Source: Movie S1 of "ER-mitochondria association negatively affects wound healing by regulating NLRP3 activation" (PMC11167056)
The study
The authors use infected mouse wounds and cultured human keratinocytes to ask how two antibiotics, linezolid and vancomycin, affect skin repair after infection with methicillin-resistant Staphylococcus aureus (MRSA), and look at inflammatory signalling and mitochondria in the keratinocytes.

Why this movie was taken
It is a basic check of the cell infection model, made to see how the host cells fare early in infection. HaCaT cells (immortalised human keratinocytes) in antibiotic-free medium were infected with MRSA strain ATCC 43300 at 50 bacteria per cell; the methods and legend mention no antibiotic treatment for this movie. Imaging is label-free 3D holotomography (Nanolive 3D Cell Explorer, 60x objective): grey levels come from refractive index, with no dye or fluorescent marker. Each frame is a maximum-type projection of the reconstructed volume. Single panel, one frame every 2 min, printed clock from 0 to 360 min. Scale bar 10 µm. No structures are labelled in the frames.

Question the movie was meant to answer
What happens to the keratinocytes, in appearance and behaviour, during the first 6 hours of infection with MRSA?

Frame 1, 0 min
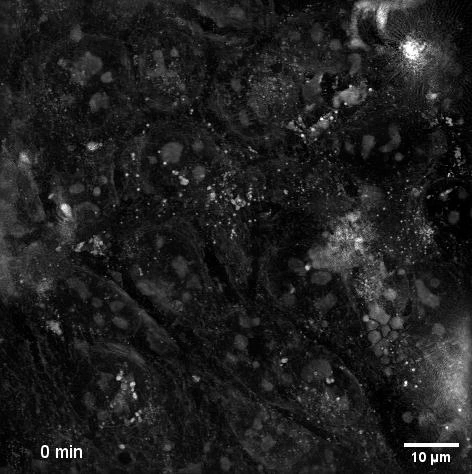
HaCaT keratinocytes here form a nearly confluent sheet, the culture counterpart of the epidermal cells that close a wound. Spread keratinocytes normally stay flat by pulling on actin bundles anchored to the substrate and to their neighbours, while mitochondria supply the ATP for ion pumping, volume control and membrane repair. MRSA can challenge all of this: from other work, S. aureus adheres to keratinocytes, can enter them, and secretes pore-forming toxins such as alpha-toxin. At 50 bacteria per cell without reported antibiotic, the movie asks how long the cells hold their shape and contents.

At the start most cells look spread and intact. Smooth, moderately dense bodies sit in groups within paler rounded areas, as expected of nucleoli in large, open nuclei. Small, highly refractile granules beside the nuclei are probably lipid droplets, perhaps with some lysosomes, and faint parallel fibres along cell margins fit actin bundles under tension. The sheet is not uniform: a few dense, granular regions may be thicker or already rounded cells. One packed cluster holds bodies of roughly 2–3 µm, large for single cocci (about 1 µm), so they are more likely vesicles or cell fragments. Without a label, bacteria cannot be told reliably from host granules.

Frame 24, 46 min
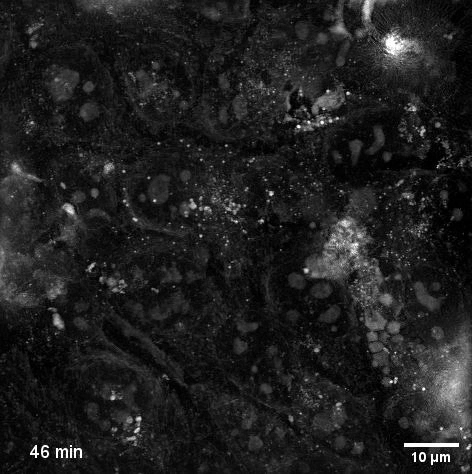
The keratinocytes are still behaving as a living, mobile sheet 46 min into the recording, with no clear sign of widespread collapse. Most keep broad outlines and distinct nucleoli. The nucleoli of a cell near the middle travel together by about 7 µm, while those near the packed cluster barely move, so this is local cell or nuclear movement rather than stage drift. Such movement probably depends on actomyosin traction and adhesion turnover; a curved, fibre-like band now visible beside the moving nucleus may be an actin bundle or cell edge. Granules regroup around nuclei, consistent with continuing organelle transport.

The bodies in the packed cluster flatten against one another and rearrange into a column without visibly bursting, which favours soft vesicles over bacteria. A low-index space beside a dense, irregular body changes shape but persists; it could be a fluid vacuole or a gap between cells. Toxin exposure may already have begun, but any injury is still below what shape alone reveals.

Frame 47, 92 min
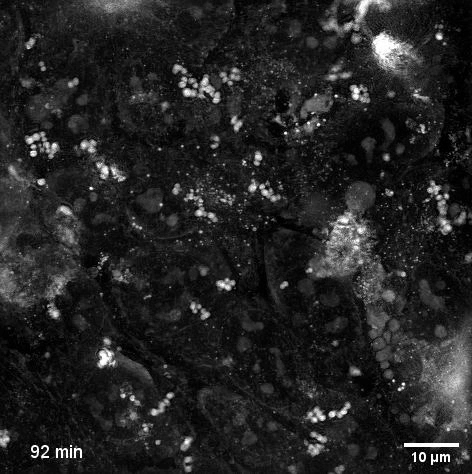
MRSA is now colonising the keratinocyte sheet. Dense, round bodies of about 1–1.3 µm, in pairs, short chains and grape-like clusters, are scarce up to about 56 min, appear from about 58–60 min, are conspicuous by 62–68 min and are spread across the field by 92 min. Their size and grouping fit staphylococci, so bacteria can now be told from most host granules.

Such quick, scattered appearance suggests that many settled from the medium, while division probably enlarges the clusters. One small group stays nearly in place and goes from about three bodies to six in 25–30 min, near the doubling time of S. aureus in rich medium. That group is probably attached, though a projection cannot show whether bacteria lie on or inside the cells.

Most keratinocytes still keep nucleoli and a spread sheet. The dense granular cell carries a smooth sphere about 5 µm wide, probably a membrane bleb. The sphere was already there, fainter, within the first minutes of the recording, before cocci were conspicuous, and only gains a sharp outline around 60 min. It therefore reports a cell that was already abnormal rather than a new response to the arriving bacteria.

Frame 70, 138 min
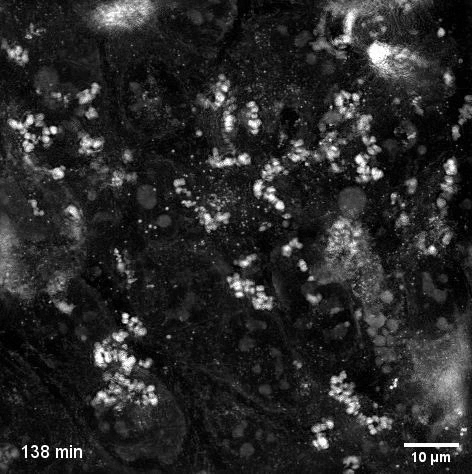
MRSA is now multiplying into microcolonies faster than the keratinocytes visibly change. Near the middle, one group of about six cocci expands smoothly until about 116 min, at a pace that would double it in roughly 30 min. It then nearly doubles in a single step by 118 min because a separate cluster arrives beside it and joins, after which the joined colony grows on more slowly, doubling in roughly 40 min. A neighbouring pair becomes three over about 25 min. Daughters stay together, as expected for S. aureus, which divides in successive, differently oriented planes. Arrival and movement over the cells therefore add to growth, and final colony size alone would overstate division.

Most keratinocytes keep spread outlines and nucleoli, and the granular cell's smooth bleb persists without clear enlargement: neither rapid recovery nor rupture. One irregular nucleolus left of centre becomes a smooth oval. This could be an early sign of reduced ribosome production under stress, but a single nucleolus may simply have turned or reshaped. Denser colonies probably expose the cells to more toxin and greater competition for nutrients. Agr quorum sensing, known to increase toxin production in S. aureus, may contribute, but cannot be seen here.

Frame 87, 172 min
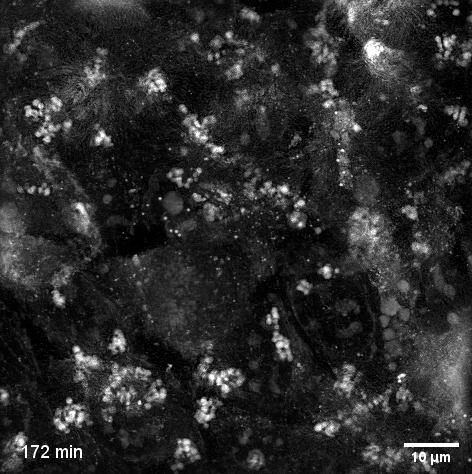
A keratinocyte near the middle is entering mitosis. Its irregular nucleoli fade, and its nuclear area fills with coarse grains from about 150 min; by 158–162 min these form a cloud about 13 µm wide with a paler centre. This fits nucleolar breakdown and chromosome condensation in prophase, as known from other human cells (PMC9151767), followed by a prometaphase ring. By 170–172 min the grains draw toward a broad band and the cell body thickens. Between 160 and 172 min a low-index wedge about 12 µm long opens along its border with the granular cell to its left, as expected when a rounding cell pulls in its margins. Alpha-toxin could also weaken such a junction by activating ADAM10 to cleave E-cadherin, as known from other epithelia, but nothing here requires it.

The nucleus beside the gap keeps its smooth oval nucleolus but shifts roughly 5 µm, while another to the right keeps several nucleoli. The bleb on the other granular cell, to the right, dims without swelling or visibly bursting.

MRSA clusters persist, but their bands bend and split, and one long band largely disperses between 166 and 172 min. Moving cell surfaces or loose attachment probably redistribute them; such fading is not evidence of bacterial death, and growth is now harder to count.

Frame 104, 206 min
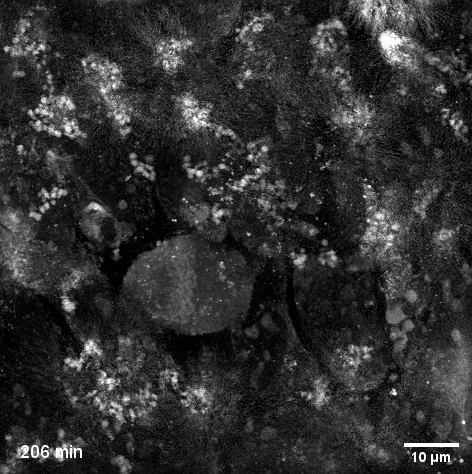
The dividing keratinocyte rounds up and aligns its chromosomes. It condenses from a hazy patch into a sharply bounded, smooth oval about 24 by 18 µm, while the broad band across its middle, present since the early 170s, narrows and becomes steadily denser until 206 min. Small granules stay mostly beside this band, which fits chromosomes aligned on a metaphase plate. Low-index spaces around the cell therefore probably reflect mitotic rounding, in which cortical actomyosin tension and osmotic pressure lift margins off the substrate. The plate has not split, but 30–35 min between first congression and a sharp plate is no evidence of arrest.

So at least one cell can still assemble a spindle among growing MRSA. Cocci below it link into a long chain by 184–188 min, then gather into a broader mass, suggesting surface movement as well as growth. Across the gap, a dense body in the left-hand granular cell becomes a hollow, ring-like structure, perhaps a vacuole or new bleb.

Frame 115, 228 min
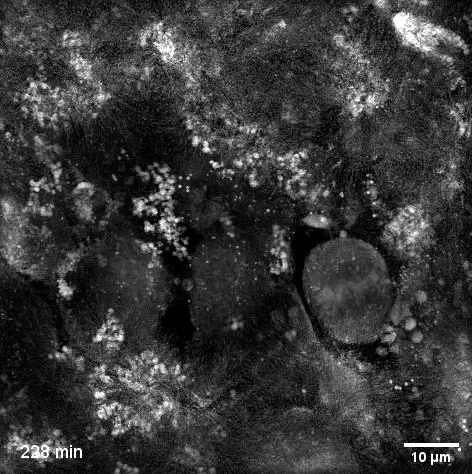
The keratinocyte completes anaphase and cytokinesis among growing MRSA. Its metaphase plate starts to split by 208 min into two parallel bands, about 9 µm apart by 210 min and 12 µm by 214 min, when a furrow cuts in between them; two rounded daughters are distinct by 216 min. This speed is ordinary for cultured human cells. Chromosome separation implies that the spindle checkpoint was satisfied, and a RhoA-driven actomyosin ring probably closes the furrow. The bands then blur and the daughters grow fainter and less sharply bounded, fitting chromatin decondensation and respreading rather than lysis.

The neighbour to the right rounds up behind a widening gap, reaching about 16 by 20 µm, with a band across it by 224–228 min. It is probably entering metaphase, so this gap too need not mean toxin-induced detachment. Beside it, the dense granular cell that has looked abnormal since the start pulls in its tapered side and becomes a compact ball, perhaps because it is dying, or because its rounding neighbour no longer stretches it.

Cocci gather into a large cluster beside the cleft between the daughters within about 8 min, too fast for growth alone; moving cell surfaces probably carry or release them there.

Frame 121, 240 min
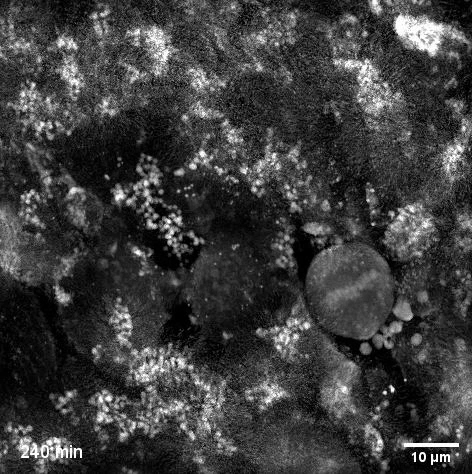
The second keratinocyte has reached metaphase while the first pair of daughters settles back into the sheet. Its broad, diffuse band condenses steadily into a sharp plate about 10 µm long, and the cell rounds further to roughly 16 by 17.5 µm. This supports my reading of mitotic entry: spindle microtubules are probably aligning the chromosomes while cortical tension holds the cell round. The plate has not split, so anaphase is still pending.

The daughters keep a narrow waist between two low-index spaces, perhaps an intercellular bridge awaiting abscission. Their edges soften, and the lower space shrinks by 238–240 min, fitting respreading and renewed contact. Clear nucleoli have not yet returned.

MRSA clusters expand below the daughters, while the mass above the cleft stretches into a band. Another cluster appears between the right daughter and the metaphase cell within 2 min, too fast for growth, so it probably arrived or moved into view. Despite this load, neither dividing cell line shows lysis; subtler toxin injury would not show here.

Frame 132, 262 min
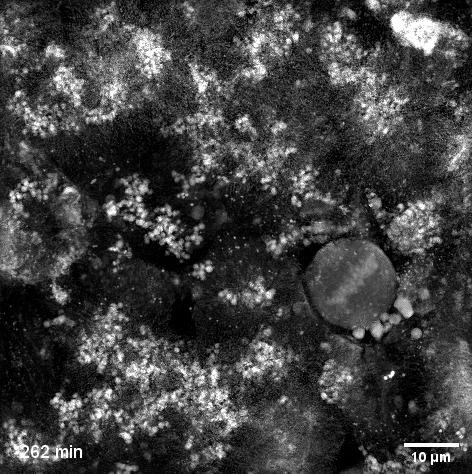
The second keratinocyte is still holding in metaphase. Its plate turns by about 20° between 240 and 262 min but does not split, probably because astral microtubules pulled on by cortical dynein are rotating the spindle. A band has been present for about 35–38 min, close to the roughly 35 min between first band and splitting in the first dividing cell, so no delay by infection is apparent.

A third cell, cut by the lower field edge, rounds up with a dense band by 248–254 min, then blurs by 262 min. It was probably in mitosis too, but no separated chromosome sets are visible, so its outcome is unknown.

The first daughters keep flattening and fading, yet the space below their waist persists, so the closure I noted at 240 min was not sustained. A small dense spot stays in the waist, which fits a midbody on a bridge that has not yet been cut. MRSA below them thickens into a nearly continuous mass, consistent with growth. One cluster shifts about 9 µm over the right daughter, probably carried by its spreading surface or moving freely. No cell visibly lyses.

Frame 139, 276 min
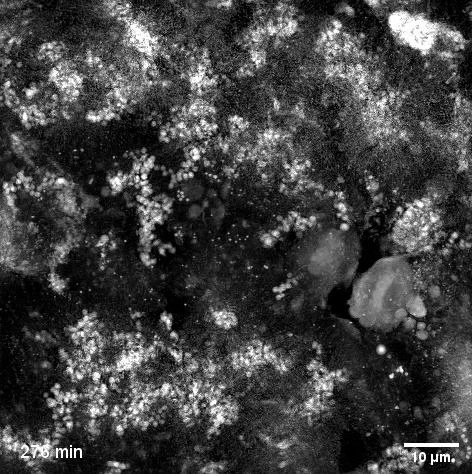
The second keratinocyte passes from metaphase to two daughters within about 10 min, so its alignment was not a permanent mitotic arrest. A single plate is still present at 262 min, broadens at 264 min and is two separate bands by 266 min. By 268 min the cell has elongated, and by 272 min a furrow has divided the body. The daughters separate at right angles to the old plate, as expected when the spindle axis sets the cleavage plane. By 276 min a low-index gap several micrometres wide lies between them. The left daughter blurs, probably as it flattens and its chromatin decondenses, while the right keeps a band and a lobed edge. Smooth bodies of about 2–3 µm that already bordered the mother cell through metaphase now press against or overlie this edge, so they explain at least part of the lobing. Ordinary late-division blebs may add to it, and neither daughter visibly lyses.

The first pair's lower space narrows again, fitting continued respreading. The MRSA mass above their cleft swings upright while largely holding together, so its cocci probably adhere to one another and are carried by moving cell surfaces.

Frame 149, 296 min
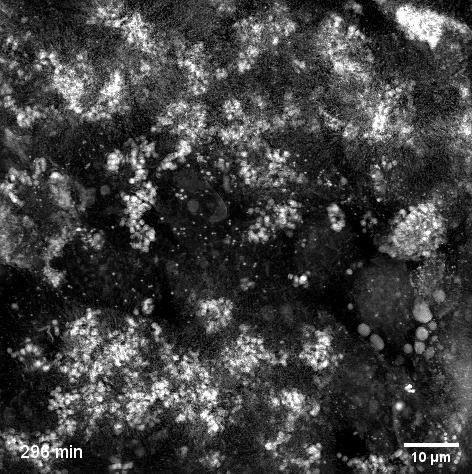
The second pair of daughters is leaving mitosis. The right one's chromosome band disappears by about 282 min and its body steadily fades, roughly halving in density by 296 min, as its sister also fades, which fits chromatin decondensation and flattening. The right body keeps nearly the same visible outline, about 11 by 14 µm, so dilution by swelling or loss of protein through a leaky membrane could also lower its refractive index; thin spread margins would be hard to see.

The smooth bodies of about 2–3 µm along its lower edge stand out more clearly as the daughter thins. They are the same bodies that bordered its mother in metaphase, and they come from the packed cluster seen in this region since the start. They are therefore not new blebs or vesicles shed by this daughter, and they say nothing about toxin injury to it. No rupture is visible.

MRSA clusters enlarge and compact, consistent with growth and adhesion between cocci. A nucleus beside the upright mass keeps its rounded nucleoli, with a clear curved nuclear or cell edge beside it, so host structure is still preserved there.

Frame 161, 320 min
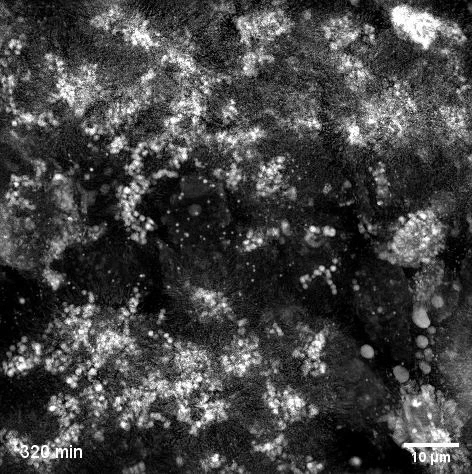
A keratinocyte near the lower right is now contracting or ruffling strongly, beside daughters that have largely left mitosis. From about 298–304 min a granular, fibrous cell body emerges where a smooth, thin area with nucleoli lay before. It is dense with radiating edges by about 314–320 min, and a low-index gap lies to its left. This fits actomyosin contraction with retraction fibres, perhaps after toxin-driven calcium entry. A folding cell margin, a neighbour sliding over, or another mitotic rounding could look similar, although no chromosome band is visible.

The right daughter keeps fading, and its faint body lengthens along the column of smooth bodies from about 13 to roughly 17 µm. Respreading therefore explains the fading better than leakage, which is not excluded. Two of the long-standing smooth bodies that touched it round up and drift away by about 4 and 7 µm without bursting, while others stay in a column. They behave like separate vesicles or old cell fragments rather than blebs rooted in this daughter.

One compact MRSA group opens into a branched chain within 8 min, probably rearranging more than growing. Cocci also line a low-index slit about 10 µm long, beside a nucleus that keeps its rounded nucleolus; the slit is open at 304–312 min and narrower near 318–320 min, so this border is moving rather than steadily tearing.

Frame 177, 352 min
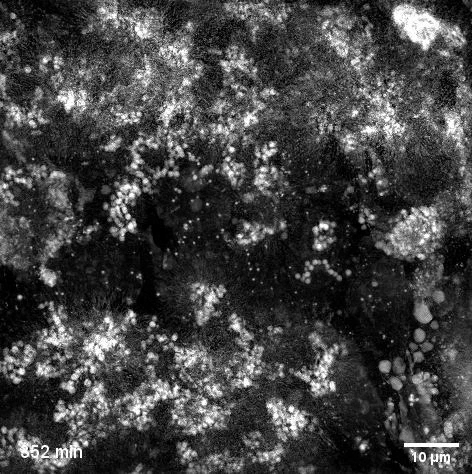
The lower-right keratinocyte is coming apart or pulling out of view. Its dense, radiating body holds until about 326 min, loses much of its density by 336 min, thins into strands by 342–346 min, and by 352 min leaves narrow fibres among smooth vesicles. No chromosome band or daughters appear, so mitotic rounding is now less likely. Retraction with membrane shedding fits better, perhaps because toxin pores let calcium in and drive contraction, but movement out of the field or respreading remain possible. Smooth vesicles gather beside the fibres without bursting. Two of them are the older bodies that had drifted in from beside the dividing cell; one or more others appear at the frayed edge and probably come from this cell.

Beside the nucleus with the rounded nucleolus, the slit that had narrowed by 320 min reopens from about 324–326 min and stays open as a gap roughly 10 µm long. The neighbouring margins are probably retracting or their junctions shifting; no rounding cell borders it. Because this border has opened before, the gap is weak evidence for new tearing. The nucleolus persists while the surrounding outline fades, which could mean thinning or dilution, but not proven lysis.

MRSA clusters persist and rearrange: a loose ring compacts and the branched chain bends into an arch, with little clear net growth.

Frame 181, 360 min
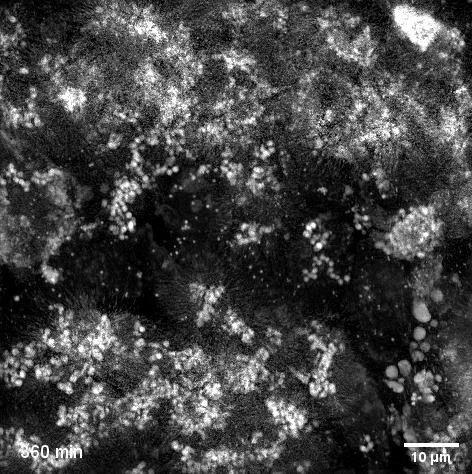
By 6 h the keratinocyte sheet carries a heavy MRSA load and at most patchy injury, with no sudden collapse in these last minutes. At the lower right no cell body re-forms. The smooth vesicles shift by only about 1 µm and stay unruptured, suggesting membrane-bound remnants or blebs that still hold dense contents. The gap beside the nucleus with the rounded nucleolus fades, sharpens and blurs again, so neither resealing nor further tearing is established. That nucleolus persists faintly, which shows retained nuclear structure but not viability.

The ring of MRSA opens while the arch below draws closer to it, probably by loose cocci sliding or turning rather than by growth. The larger bacterial masses change texture from frame to frame and increasingly hide the host cells.

Over the movie, MRSA multiplied while two keratinocytes completed division and a third probably entered it. The late loss of the lower-right cell body fits toxin injury, but most of the smooth vesicles trace back to a cluster present from the start and do not count as toxin-induced shedding. Without an uninfected control or death marker, the cause and the number of dying cells remain unproven.

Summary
Keratinocytes hold a sheet together through actin tension, adhesion and ATP-driven ion pumping, while MRSA competes for nutrients and can secrete pore-forming toxins. Most cells start spread, with clear nucleoli (0–46 min). Cocci appear from about 58–60 min and are conspicuous by 62–68 min, probably by settling, then grow into microcolonies with local doubling of roughly 30–40 min (92–138 min). Arrival, merging and movement add to colony size and make later growth hard to measure.

The host cells keep working under this load. One loses its nucleoli and condenses its chromosomes from about 150 min, forms a plate by the mid-170s, starts anaphase by 208 min and divides by 216 min. A second has a plate from about 224 min and divides by 272 min, and a third, cut by the field edge, shows a plate near 250 min. Both pairs of daughters then fade, probably by respreading, though protein leakage is possible for one. After about 298 min a cell at the lower right condenses, then loses density from about 328 min and thins to strands by 352 min. A slit between other cells opens, narrows and reopens. By 360 min heavy bacterial masses hide much of the sheet, yet some nuclear structure persists.

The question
The movie answers this partly. The keratinocytes do not collapse together: they move, round up, divide and respread while MRSA multiplies (0, 138, 240 and 296 min). The clearest gaps at 160–230 min belong to cells rounding for mitosis, not to toxin-weakened junctions. The late contraction and thinning at the lower right suggests patchy injury (300–352 min), but no lysis is proven.

Two features that look like injury predate the bacterial growth. The smooth vesicles trace back to a packed cluster present at 0 min, and most were displaced as the second cell rounded and divided. The dense granular cell and its round bleb were also there in the first minutes. With no uninfected control, death marker or bacterial label, cause, viability and invasion stay open, and bacterial masses obscure the late cells.

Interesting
1. Two keratinocytes complete mitosis among growing bacteria, so spindle function and cytokinesis survive at least locally. I am very sure of the divisions. From first band to splitting takes about 35 min in the first cell and about 40 min in the second, so nothing suggests a growing delay, though two cells cannot exclude one. H2B-reporter cells with and without MRSA would test this.

2. A compact, granular, round body about 9–10 µm wide, beside the second dividing cell, keeps its form from about 230 to 360 min while bacterial clusters rearrange. Followed backward, it is the dense granular cell present at 0 min, which draws in its tapered side at about 205–230 min. It is therefore more likely a shrunken or dying host cell than a new bacterial colony, though cocci may have settled on it; I am fairly sure of the tracking, less of the cause. A membrane-integrity dye with fluorescent MRSA would separate these.

3. In one nucleus near the middle an irregular nucleolus becomes a smooth oval by about 130 min, and a nucleus in that area keeps a rounded nucleolus late. This could reflect reduced ribosomal RNA synthesis, but turning or normal remodelling is possible, and the irregular nucleoli of its neighbour vanished because that cell entered mitosis; confidence is low. Fibrillarin imaging with nascent-RNA labelling, against uninfected cells, would test it.

